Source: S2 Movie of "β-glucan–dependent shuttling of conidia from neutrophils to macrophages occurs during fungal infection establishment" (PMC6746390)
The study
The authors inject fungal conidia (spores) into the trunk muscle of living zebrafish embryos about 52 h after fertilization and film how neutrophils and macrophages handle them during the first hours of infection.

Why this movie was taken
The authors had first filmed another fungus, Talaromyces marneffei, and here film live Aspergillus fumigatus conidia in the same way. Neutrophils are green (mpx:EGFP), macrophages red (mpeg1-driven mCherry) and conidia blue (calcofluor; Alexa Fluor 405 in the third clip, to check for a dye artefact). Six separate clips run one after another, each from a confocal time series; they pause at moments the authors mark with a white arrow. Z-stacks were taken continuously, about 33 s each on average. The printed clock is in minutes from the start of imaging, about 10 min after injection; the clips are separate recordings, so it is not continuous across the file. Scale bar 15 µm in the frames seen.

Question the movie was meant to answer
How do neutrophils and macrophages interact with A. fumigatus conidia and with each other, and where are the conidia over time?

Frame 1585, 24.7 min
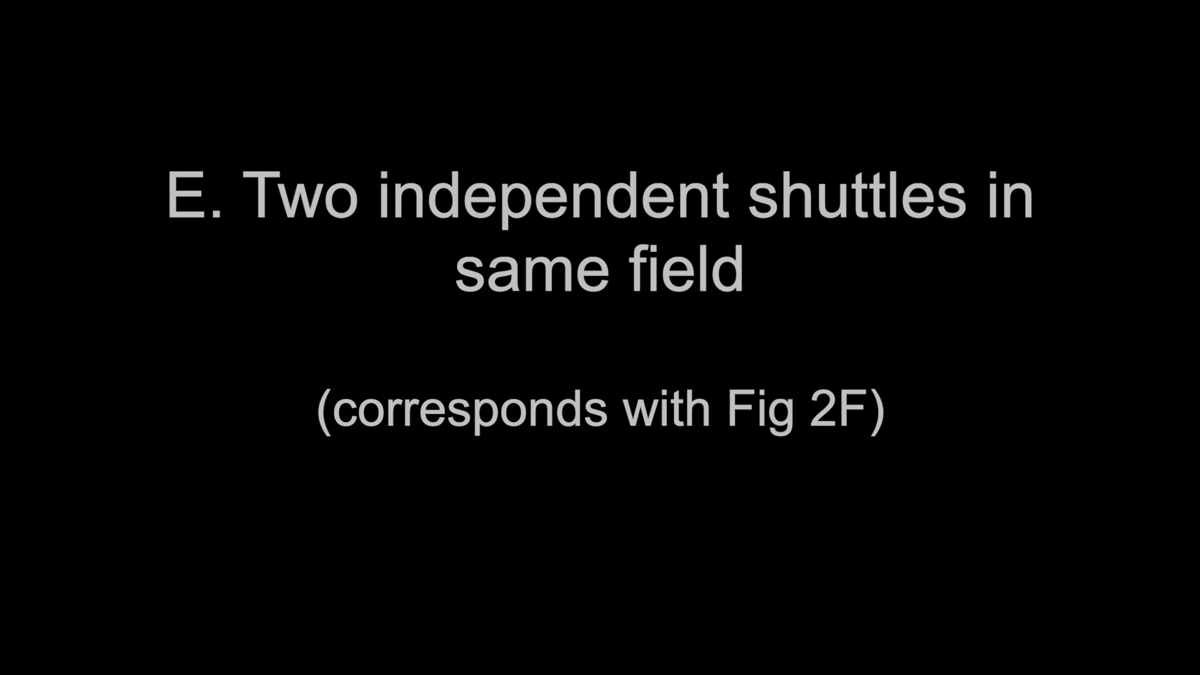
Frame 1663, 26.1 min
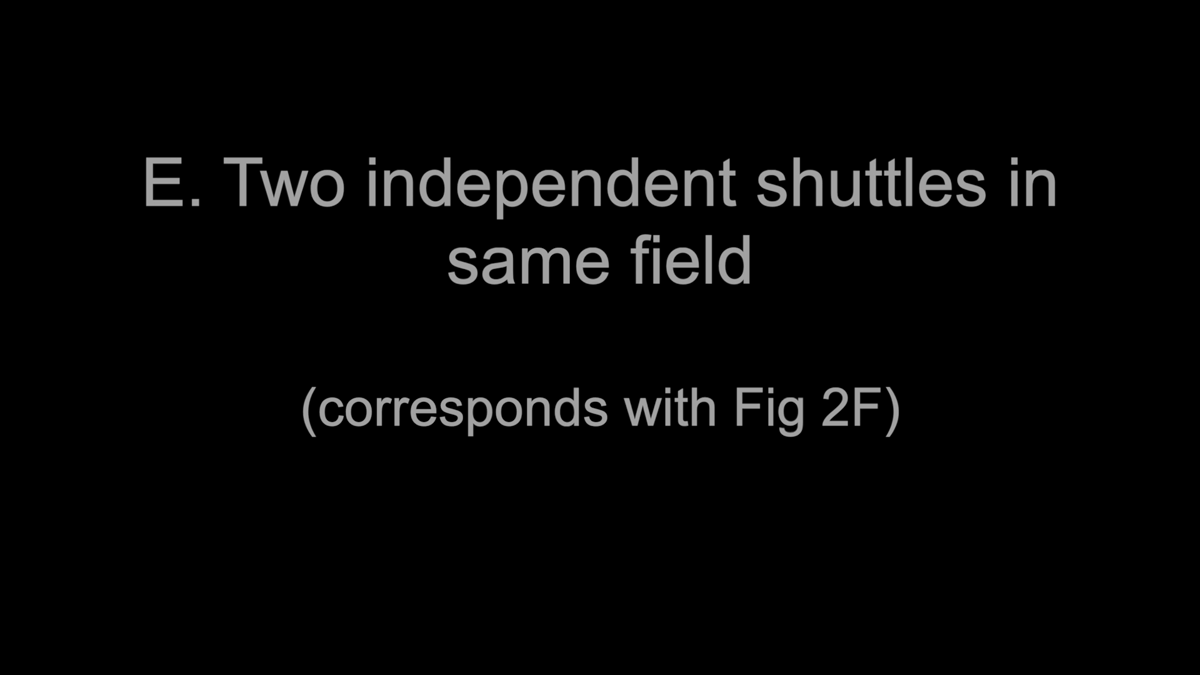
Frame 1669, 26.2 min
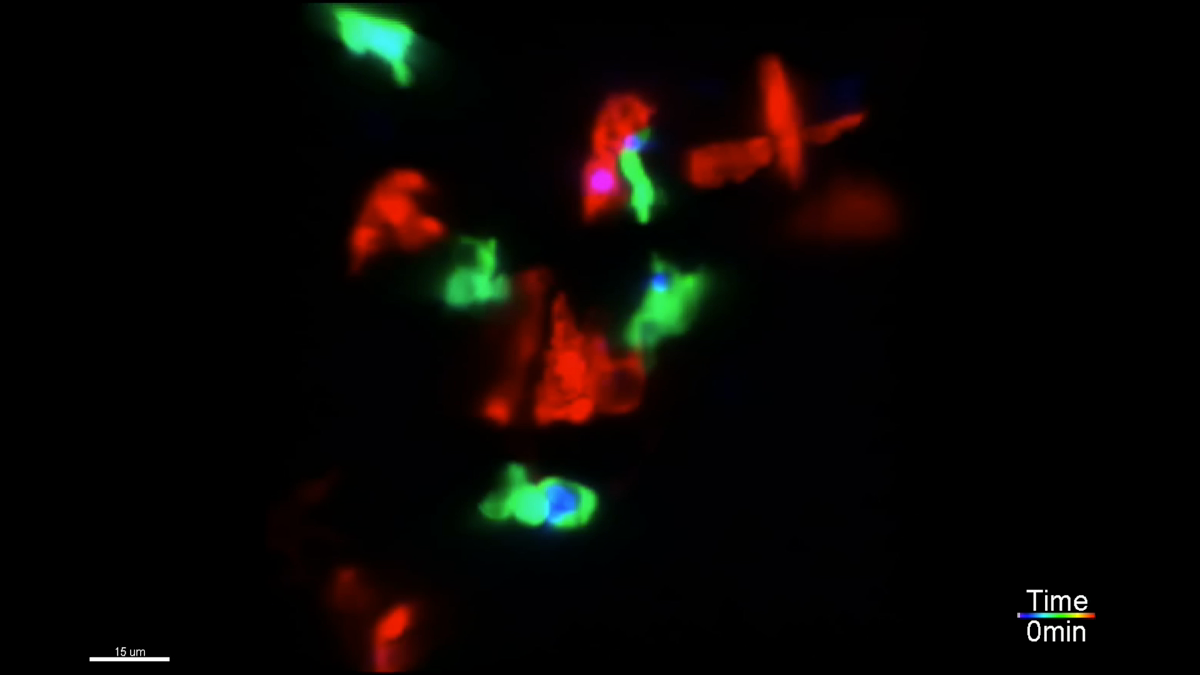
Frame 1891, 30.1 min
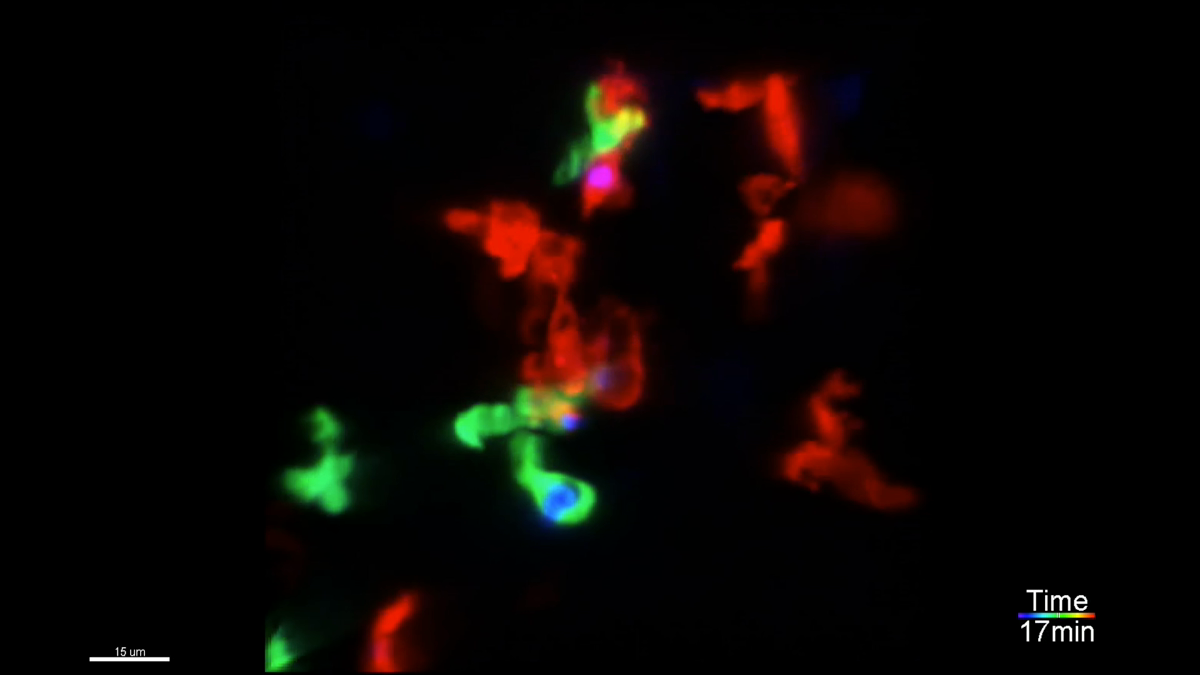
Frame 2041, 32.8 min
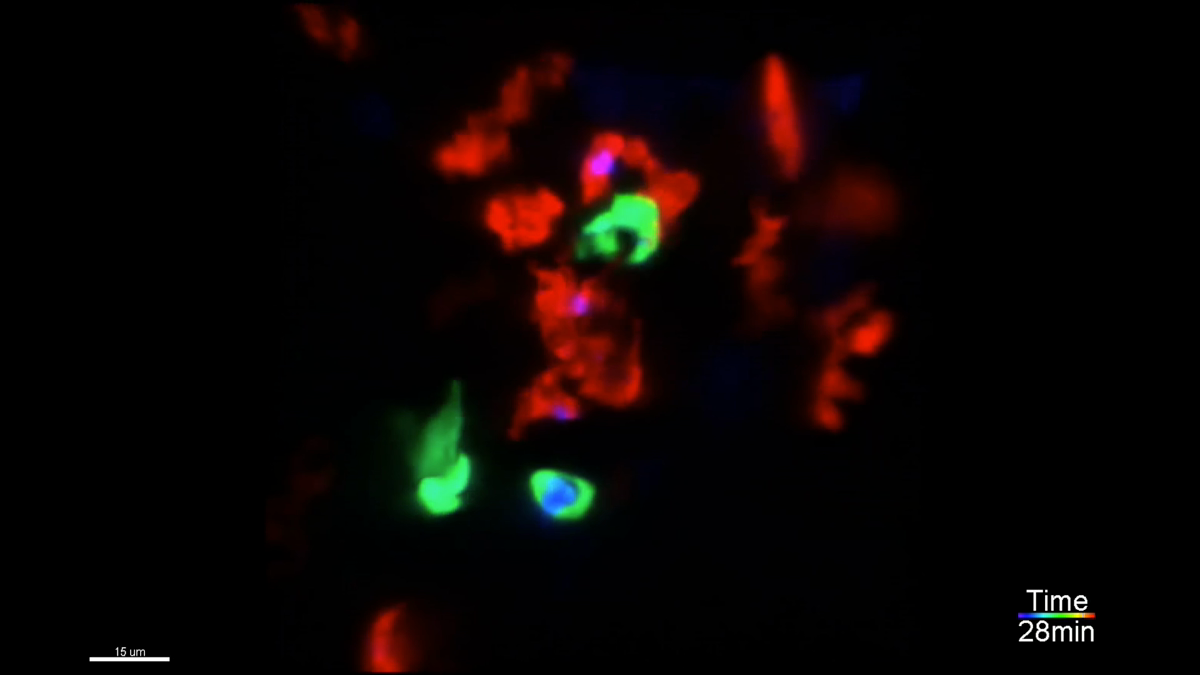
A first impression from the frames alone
Living neutrophils release conidia from a thin trailing end, often after the spore has sat at the very tip. Frames show the spore at the tip of a narrow rear at 6 min in clip 4, beyond the EGFP outline at 16 min and on a drawn-out tail at 20 min in clip 5, and at the donor tip beside the arrow at 32 min in clip 6. Donors then crawl away intact. The repeated geometry suggests that release is tied to uropod mechanics and not to donor death. Inference: the macrophage may grip the spore while the neutrophil retracts, or the rear may expel a phagosome.

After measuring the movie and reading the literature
Some crawling neutrophils lose spores from the back
In one of seven marked handovers a living neutrophil clearly dragged a spore behind it before losing it there, and a few others did so in part, but the clips do not show what makes the spore come off.

The tests that would settle the cause, blocking rear contraction and marking membrane or actin, cannot be made on these clips. What follows concerns position only.

A crawling neutrophil has a broad front and a narrow rear. The first reader saw spores at the narrow rear when they leave the cell and proposed that rear mechanics, not donor death, release them. The movie marks seven handovers. The spore is clearly behind the moving donor before release in one of seven, clip 4 (8 of 8 steps, mean cosine -0.86). It is mixed in three: clip 3 and both in clip 5, where neighbours merge in the outline and several steps put the spore in front. In clip 6 two spores sit in a side bulge and become the rear only as the cell stretches and leaves. Clips 1 and 2 were not measured; clip 2 shows no tail. The 20 min frame of clip 5 shows a spore still being carried.

Rear position at departure proves little, because a cell walking away leaves any contact behind. Position before release is more telling. Three carriers that did not pass the spore to a macrophage in the tracked stretch also trailed it: 9 of 9 and 2 of 3 steps in S7, and 4 of 6 in clip 4. They were chosen by eye. A neighbouring carrier in clip 6 keeps two spores mid-body. Red cells lie near both S7 drop-offs, so macrophage influence is not excluded, and that fungus was a cell-wall mutant. Mouse neutrophils in a dish hand over while round, so a tail is not always needed.

At the clip 4 arrow the red macrophage edge is about 5-8 µm from the spore with red zero between; it was 7-10 px away one or two stacks earlier and arrives in the next one or two. Leave-and-collect fits, but a very thin tether could be invisible.

The source paper already reports drawn-out tethers and living donors and suggests the uropod; its model moves the spore toward the macrophage and it shows drop-off and re-uptake separately. I viewed Figs 1, 2, 9, S2 and S5, not Figs 3-8. Seven searches found no closer paper.

Conclusion: the core idea is in the source paper. What is left is a small position count from selected, projected clips and a gap at one marked handover. Mechanism is untested.

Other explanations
1. Geometry by construction: a cell leaving a contact always leaves it behind. Fits clips 3 and 6; does not explain clip 4 or S7C before release. About 55% for a given marked handover. 
2. Macrophage grips the spore while the neutrophil retracts (authors' tether). Fits S1B-D by eye, perhaps clip 3. In clip 4 the spore moves with the neutrophil from (581,304) to (597,340) and red in the gap is zero; a tether too thin or dim to see cannot be excluded. About 40% generally, 30% for clip 4. 
3. Spore moved inside the donor toward the macrophage (authors' model, Fig 9). Possible in clip 3 and, since a red cell is near in most cases, not excluded elsewhere. About 35%. 
4. Spore stuck to the outside and dragged. Not separable in projections; about 20%. 
5. Artefact of paused frames or projection: pauses identified; below 10% for clip 4 and S7C, higher for clip 5 where outlines merge. 
6. Donor death before release: below 5% from behaviour; no marker. 
These are not mutually exclusive.

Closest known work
Nearest, opened: PMC6746390, the source paper. Same: living donors, drawn-out tethers, uropod suggestion, separate drop-offs. Left as new: scoring of spore position against direction of travel (1 of 7 clear, 3 of 7 mixed) and the 5-8 µm red gap at the S2D arrow. PMC6010348 (opened; word search for uropod, shuttl, trailing, drop gave no match): same group's T. marneffei study. PMC13330375 (opened, passages): dying neutrophils engulfed with their microsporidian spores, the opposite mechanism. Not opened, seen in search results only: PMC3808352, PMC9630475 (uropod retraction), PMC4221698 (Rab27, granule release at the rear), PMC3430864, PMC2920849 (non-lytic expulsion from macrophages). Seven searches returned no title or opening on rear release of swallowed spores by neutrophils; this is a limited search.

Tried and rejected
My own first claim that no macrophage is needed for rear carriage or rear loss: withdrawn, because red cells lie near the S7 drop-offs. Clip 5 at 20 min as a release: rejected, the spore is carried on. Rear position at departure as evidence: rejected as circular. One pooled p-value: rejected, steps are autocorrelated and clip 5 outlines merge. S3: crops landed on the time label. Possible pick-up of a second spore from beside a macrophage by the clip 4 donor (1421-1496): cannot be separated from overlap in depth.

